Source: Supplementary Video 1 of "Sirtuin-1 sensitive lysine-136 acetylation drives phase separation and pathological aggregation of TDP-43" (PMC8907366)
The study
TDP-43 is an RNA-binding protein, normally mainly nuclear, that is found in lesions of patients with amyotrophic lateral sclerosis and frontotemporal lobar degeneration. The authors change individual lysines of TDP-43 in cultured human HEK293E cells and test what this does to the protein.

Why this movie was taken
It follows one mutant over time in living cells. HEK293E cells were transfected with [K136Q]TDP-43-EGFP, in which lysine 136, in the first RNA recognition motif, is replaced by glutamine to mimic acetylation. Green is the EGFP-tagged mutant protein; no other marker is described. Single panel, widefield-type microscope (Axio Observer Z1), 37 °C, 5% CO2, filmed 48 h after transfection. The supplement states one image every 5 min for 4 h, but this file has only about 11 frames, so the true interval between frames is uncertain. No clock or scale bar is visible in the first and last frames.

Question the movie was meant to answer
How is the tagged mutant protein distributed within each cell, and does that distribution change over time?

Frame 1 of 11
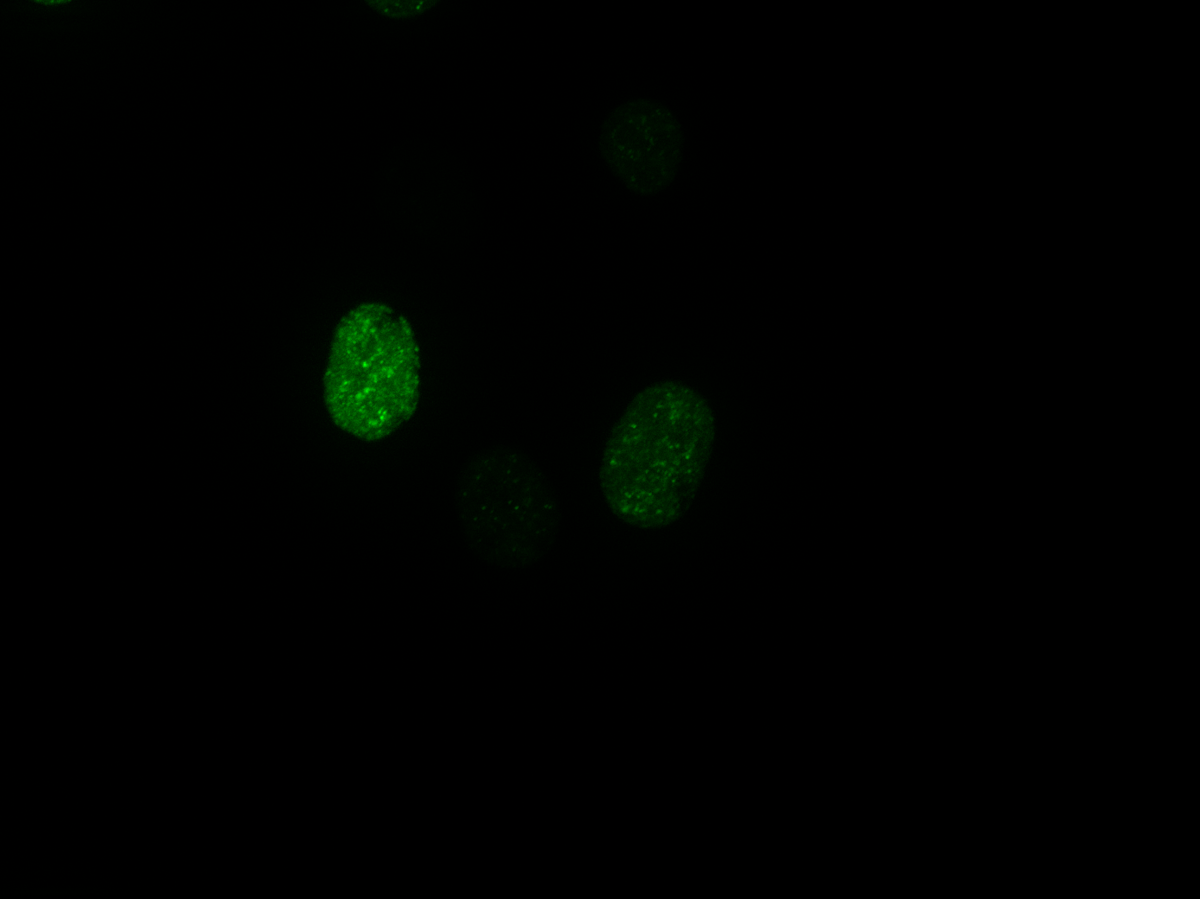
The mutant TDP-43 is held almost entirely in the nucleus, where it is already unevenly distributed. TDP-43 is imported through its nuclear localisation signal and binds mainly UG-rich RNA through two RNA recognition motifs, regulating splicing and RNA stability, while its low-complexity C-terminal tail promotes self-association. Other work indicates that RNA binding helps keep the protein soluble, and that RNA-binding-deficient forms can condense into nuclear droplets. Glutamine at position 136 removes lysine's positive charge, as acetylation would, so it probably weakens RNA contacts in the first motif. The movie asks whether the protein then stays dispersed or gathers into larger assemblies.

At this point, 48 h after transfection, EGFP fills smooth ovals that must be nuclei, although no DNA marker confirms this, and the surrounding cytoplasm is nearly dark. The brightest nucleus carries a dense, granular pool with many small, irregular foci, some clustered near one end; its dimmer neighbours show scattered puncta over a weak diffuse background. The cells differ strongly in brightness, probably because transient transfection gives each a different dose, though focus may contribute. No large round droplets or cytoplasmic inclusions are evident. The foci could be early condensates or normal RNA-processing sites; one frame cannot separate these.

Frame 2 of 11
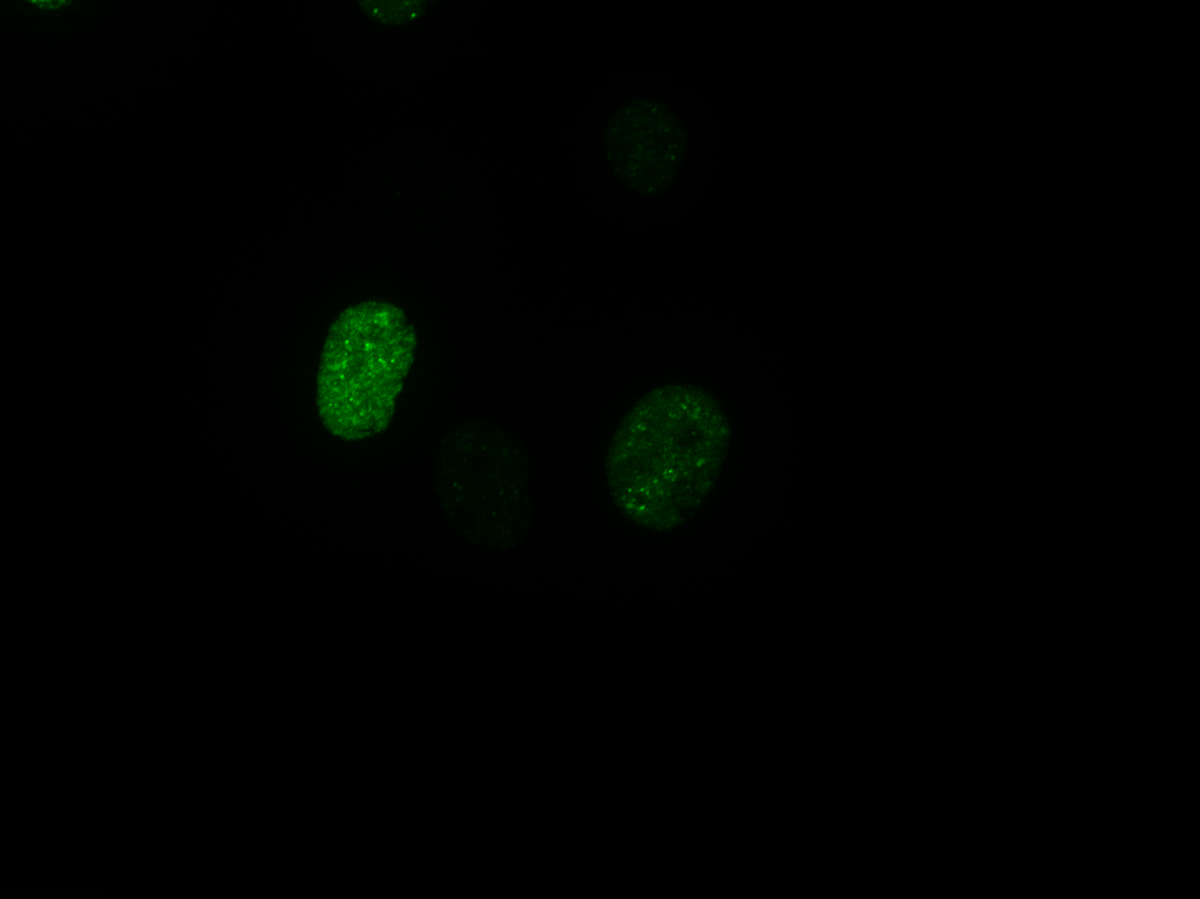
The mutant TDP-43 stays nuclear and finely granular, while its small foci are repositioned rather than merging into larger bodies. In the brightest nucleus the cluster near one end is gone and separate puncta of similar size lie elsewhere, over a diffuse pool about as bright as before. Foci may be dissolving and re-forming as molecules exchange with that pool, but the nucleus has also tilted and may have rolled, bringing other foci into the focal plane. At this frame spacing individual puncta cannot be tracked.

The larger, moderately bright neighbour now shows somewhat clearer puncta toward one end and a darker patch near the other, probably a nucleolus, from which TDP-43 is largely excluded. This is too small a difference to call condensate growth.

The nuclei themselves move: the faint one shifts toward the brightest, whose facing side is now slightly indented. Ordinary cell movement or cytoskeletal forces could explain this. No cytoplasmic inclusions appear.

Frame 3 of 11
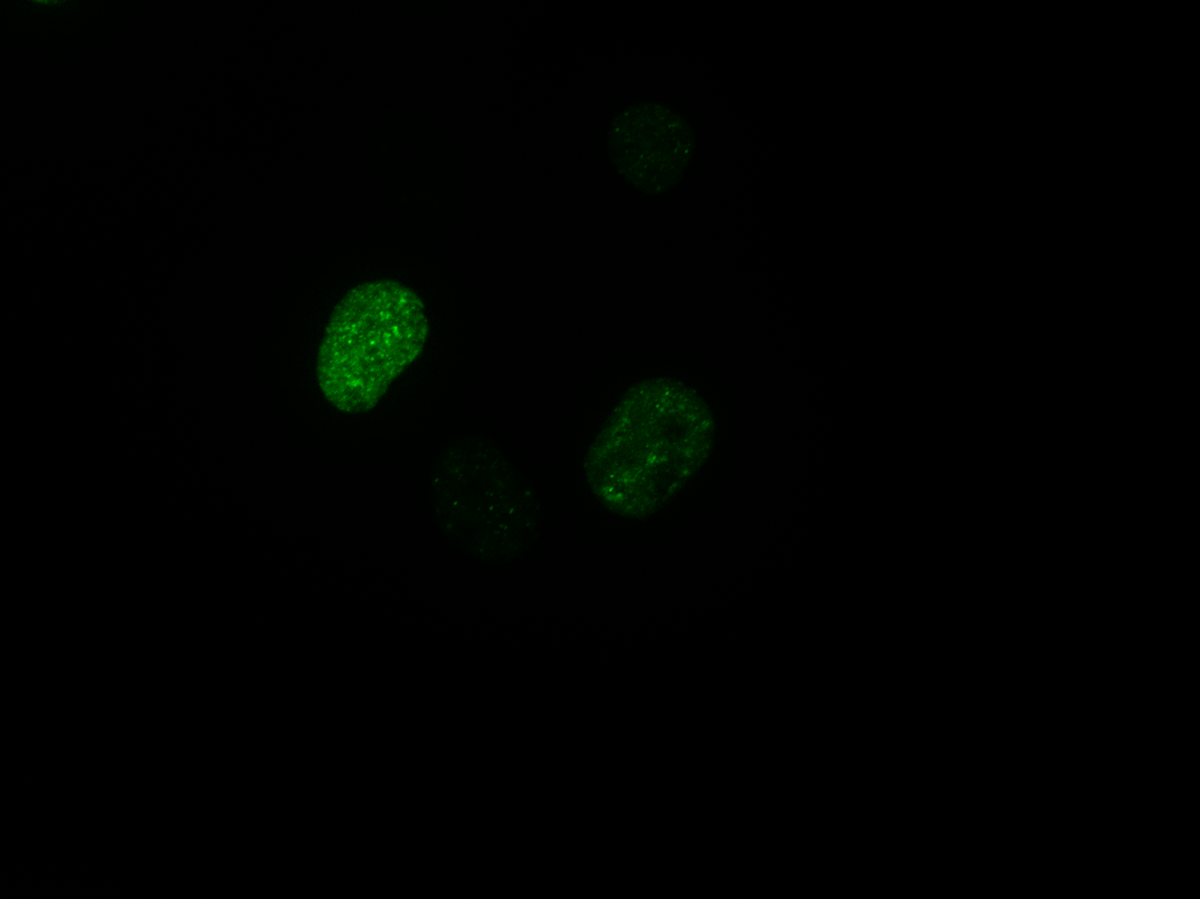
The mutant TDP-43 remains nuclear and still gathers into small foci without building larger bodies. In the brightest nucleus, puncta and short irregular patches are spread through the granular pool, some slightly crisper than before, but none has rounded up or clearly grown at the pool's expense; foci still hold only about a tenth of the signal.

The faint nucleus, with roughly a tenth of the brightest one's signal, shows distinct puncta again, much as it did at the start. Most of its protein still lies in a weak diffuse pool, with only about a fifth in the puncta, and focus may explain why they look sharper than a frame ago. Foci at such a low dose suggest that the protein gathers at particular sites, probably RNA-rich ones, rather than only where overexpression crosses a bulk condensation threshold. The larger neighbour keeps its dark patch as it moves and narrows, which supports a nucleolus.

The brightest nucleus has become bean-shaped, its indented side broadening even as the gap to the faint nucleus widens. That argues against the neighbouring nucleus pressing on it directly; cytoskeletal forces or organelles beside the nucleus are likelier.

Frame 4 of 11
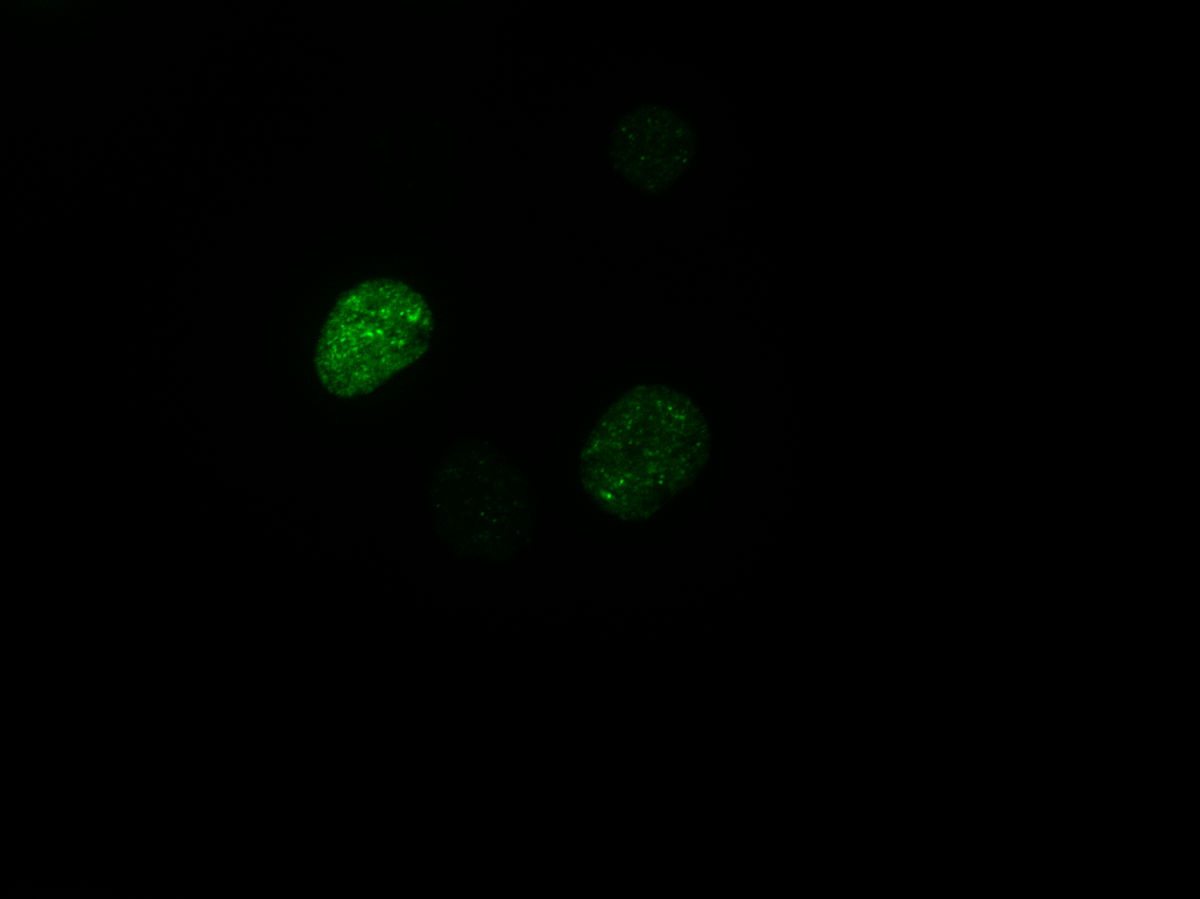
The mutant TDP-43 keeps reorganising within the nucleus, and its largest assemblies are still irregular patches rather than rounded drops. In the brightest nucleus a compact, curved patch now lies near one end beside a darker area, and short patches lie mid-nucleus, while the granular pool around them has barely dimmed. Foci now hold a little more of the signal, about 13% against 7–9% before, so this may be a first step toward clustering. The curved patch may be several foci gathered at one site, or protein lining a compartment that excludes it; it needs to persist before it counts as growth.

This nucleus has also shortened, and its indented side has straightened, so the dent was a reversible deformation, and rolling could have brought different foci into view.

The larger neighbour has lost its dark patch and shows puncta across that area. A nucleolus carried out of the focal plane could explain this, but my nucleolar identification is now less secure. The faint nucleus keeps its weak puncta without obvious growth. A small, rounder dim nucleus, set apart from the others, is nearly a fifth brighter than at the start and its puncta stand out more, perhaps because it is accumulating protein. The cytoplasm stays dark.

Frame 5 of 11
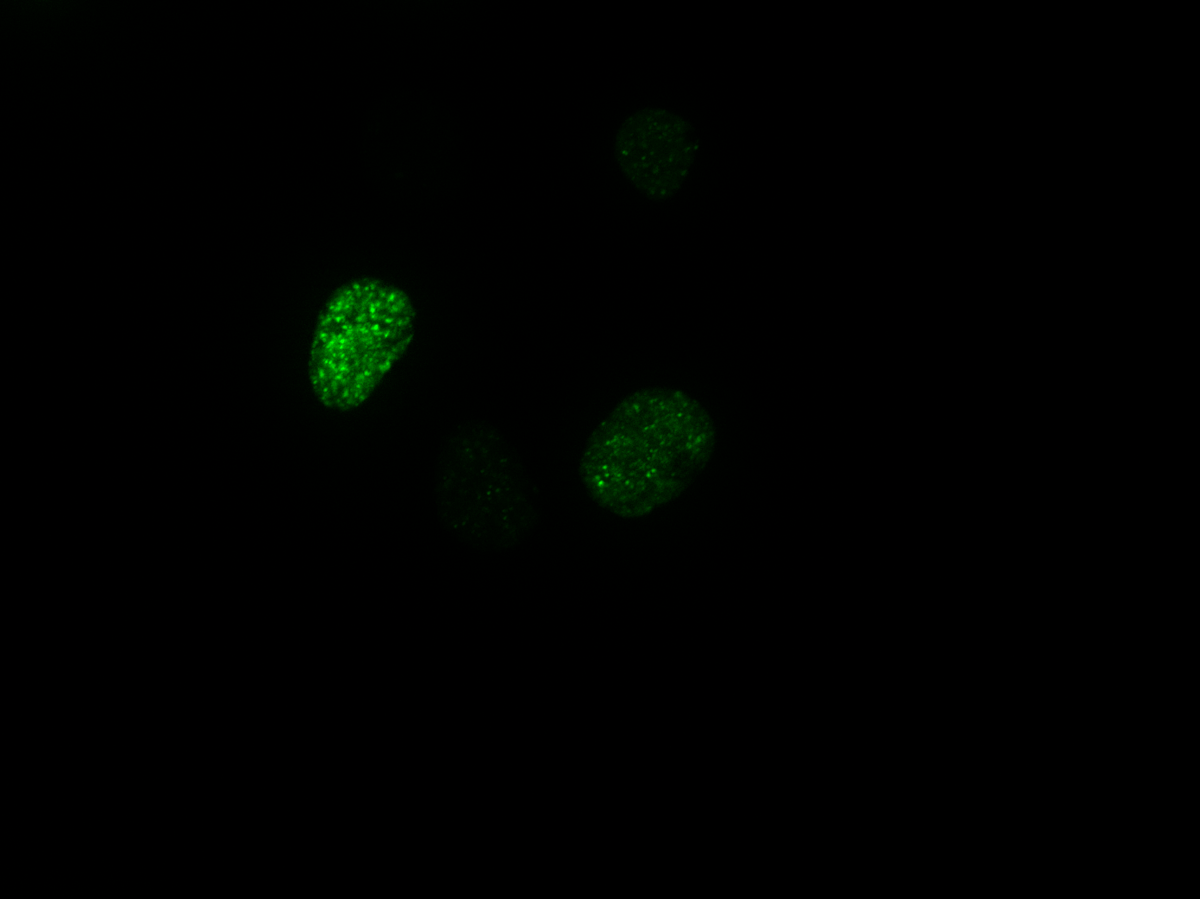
The mutant TDP-43 in the brightest nucleus has shifted to a coarser arrangement, the clearest change in its distribution so far. Larger, brighter foci now stud most of this nucleus and hold about a fifth of its signal, up from 13%, so the gaps between them stand out. This is what would be expected if protein gathers into condensates, perhaps because weakened RNA binding leaves its C-terminal tail freer to self-associate. The gaps themselves are no dimmer than a frame ago and the nucleus's total signal is about a tenth higher, so the foci need not be growing only at the pool's expense; new protein or a change of focal plane could contribute. The foci are still irregular, and any separation is partial.

The larger neighbour and the faint nucleus keep small puncta, including a cluster at one end of the larger one, so the coarsening is not shared by every cell. The small, isolated nucleus has brightened by about a third since the start but also shows only small foci. The brightest nucleus has narrowed and lengthened without changing its projected area, so compaction is a poor explanation; persistence will be the test. The curved patch from the last frame is no longer recognisable, so it was not a stable growing body. The cytoplasm remains nearly dark, with no sign of export.

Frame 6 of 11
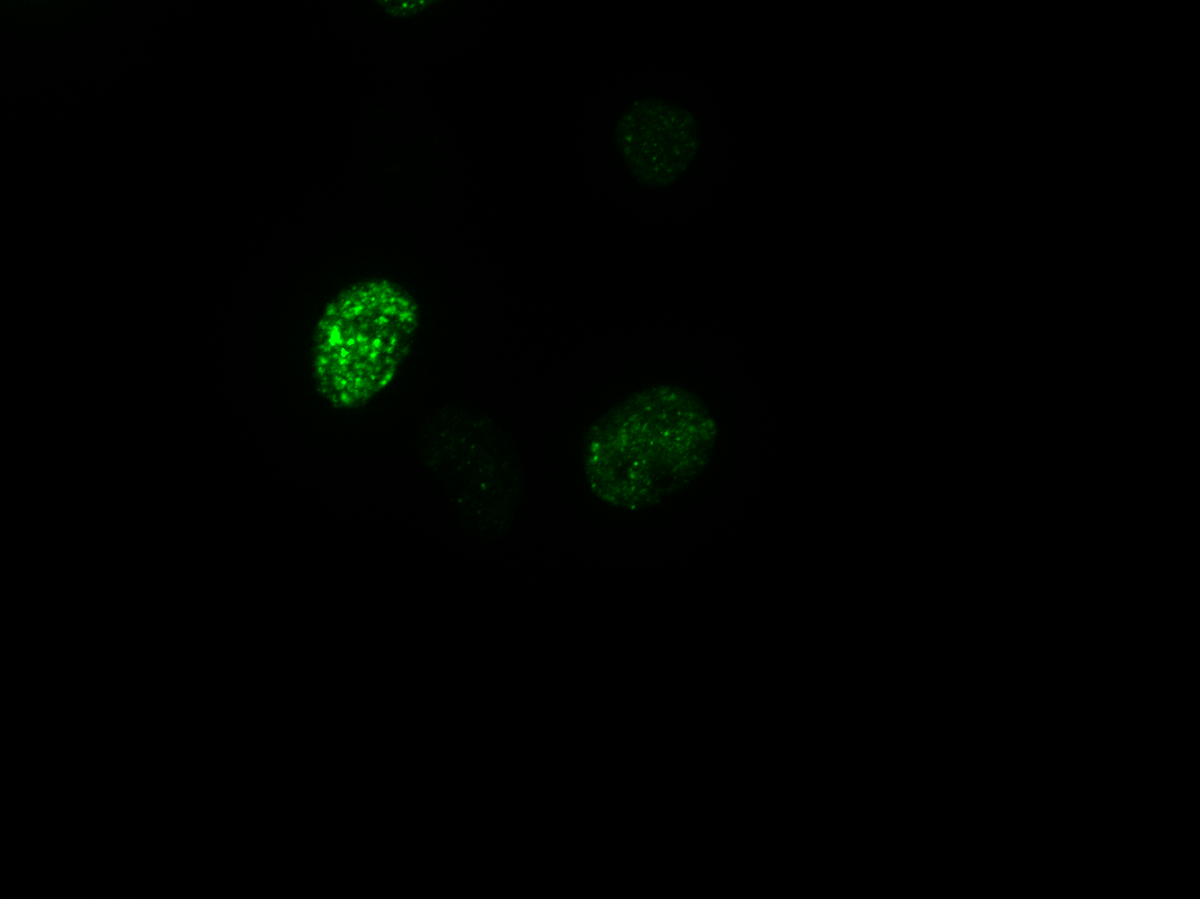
The coarsening in the brightest nucleus has persisted and advanced, so the mutant TDP-43 there is probably condensing rather than just being reshuffled. Foci now hold about 30% of the signal, up from about 20%. One patch is much larger and brighter than any earlier focus, several compact, rounder foci lie beside it, and the pool between them is a little dimmer. The nucleus has kept its size and outline, so compaction is a poor explanation, though a focal shift could still add contrast. The big patch has an irregular, lobed edge, as if several foci had met without relaxing into one drop. That would suit viscous or scaffold-bound assemblies better than freely flowing liquid, but no fusion was captured, and saturation may hide its internal structure.

The larger neighbour and the faint nucleus keep small puncta without comparable growth. The faint nucleus has moved closer to the brightest and become curved, while that nucleus stays undented. A nucleus partly visible at the field edge in the first two frames, when it held a smooth pool with a few puncta, appears to have returned, and its edge now carries brighter foci. It then looked no brighter than the larger neighbour, so amount of protein alone may not decide which cells assemble. The cytoplasm remains dark, so assembly is confined to nuclei.

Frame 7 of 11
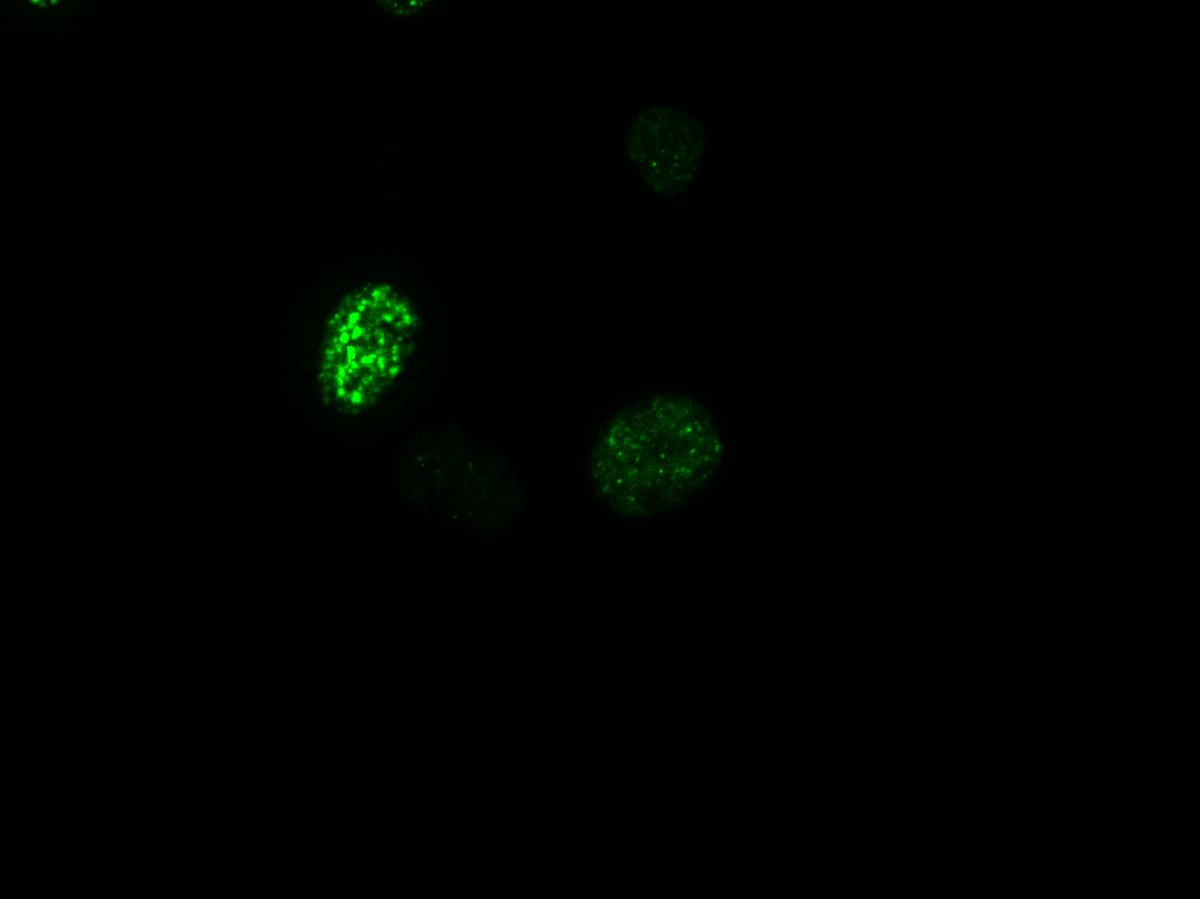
The mutant TDP-43 in the brightest nucleus is now condensing at many sites, and the bodies hold about 43% of the signal, up from 30%. Where one lobed patch dominated before, several large, compact bodies now occupy one side of the nucleus and others are scattered beyond. The darkest gaps are about 15% dimmer than at the start, as recruitment from the nucleoplasm predicts, but they have not dimmed further since the last frame. The nucleus's total signal is also higher than at the start, so new protein, or more of it in focus, probably adds to the bodies. The nucleus has narrowed only slightly, so compaction cannot explain much of this, though a focal shift could contribute.

Some bodies are nearly round but others stay elongated or jagged, perhaps because chromatin confines them or because they are viscous. The earlier lobed patch cannot be matched to any single body, so it may have split, rearranged or left focus.

The larger neighbour and the faint nucleus still carry only small puncta, even as the faint one broadens and changes shape. The small, isolated nucleus keeps brightening, now nearly half above its starting level, and holds one distinctly bright focus. Two nuclei cut by the field edge carry compact, bright foci, so strong assembly is not limited to the brightest cell in view. The cytoplasm remains dark.

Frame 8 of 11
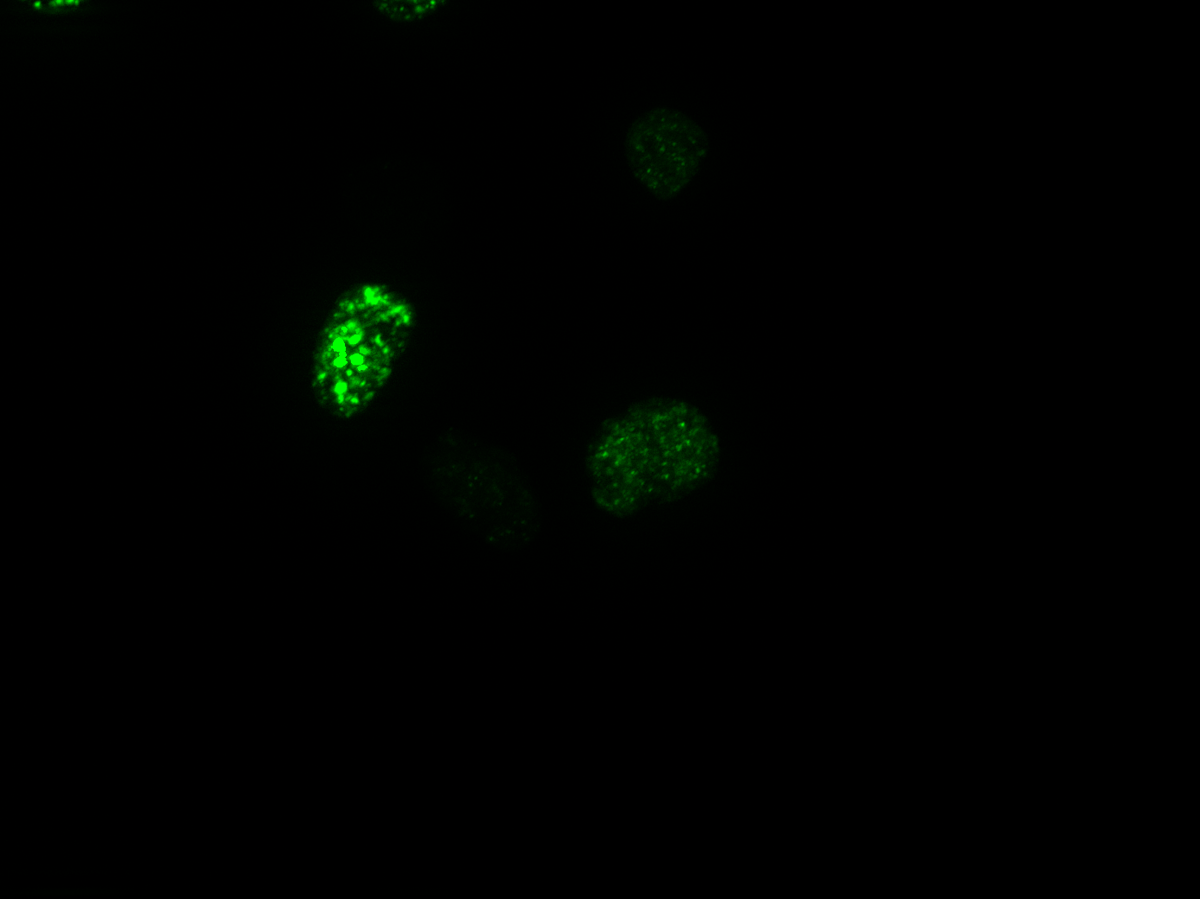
The mutant TDP-43 in the brightest nucleus is coarsening mainly because its largest bodies grow, while the gaps between them dim by a further sixth. The bright bodies cover more of the nucleus but are only slightly fewer, and their overall share of the signal is steady at about 43%. Neighbouring bodies may be coalescing, or small ones may be losing molecules to large ones through the pool. The nucleus keeps nearly the same size, so compaction is unlikely, although a focal shift could still change which bodies are seen. Several bodies are now rounder, and two are joined by a narrow neck, as in slow or arrested fusion, though the meeting itself was not captured. Toward one end the protein instead forms irregular, streaky patches, so not all of it behaves like a relaxing drop; chromatin may be shaping it there.

The larger neighbour has folded into two lobes, yet its puncta stay small, so nuclear deformation alone does not produce large bodies. Two nuclei at the field edge carry large, bright bodies, so at least two other cells are assembling strongly. No cytoplasmic inclusions appear.

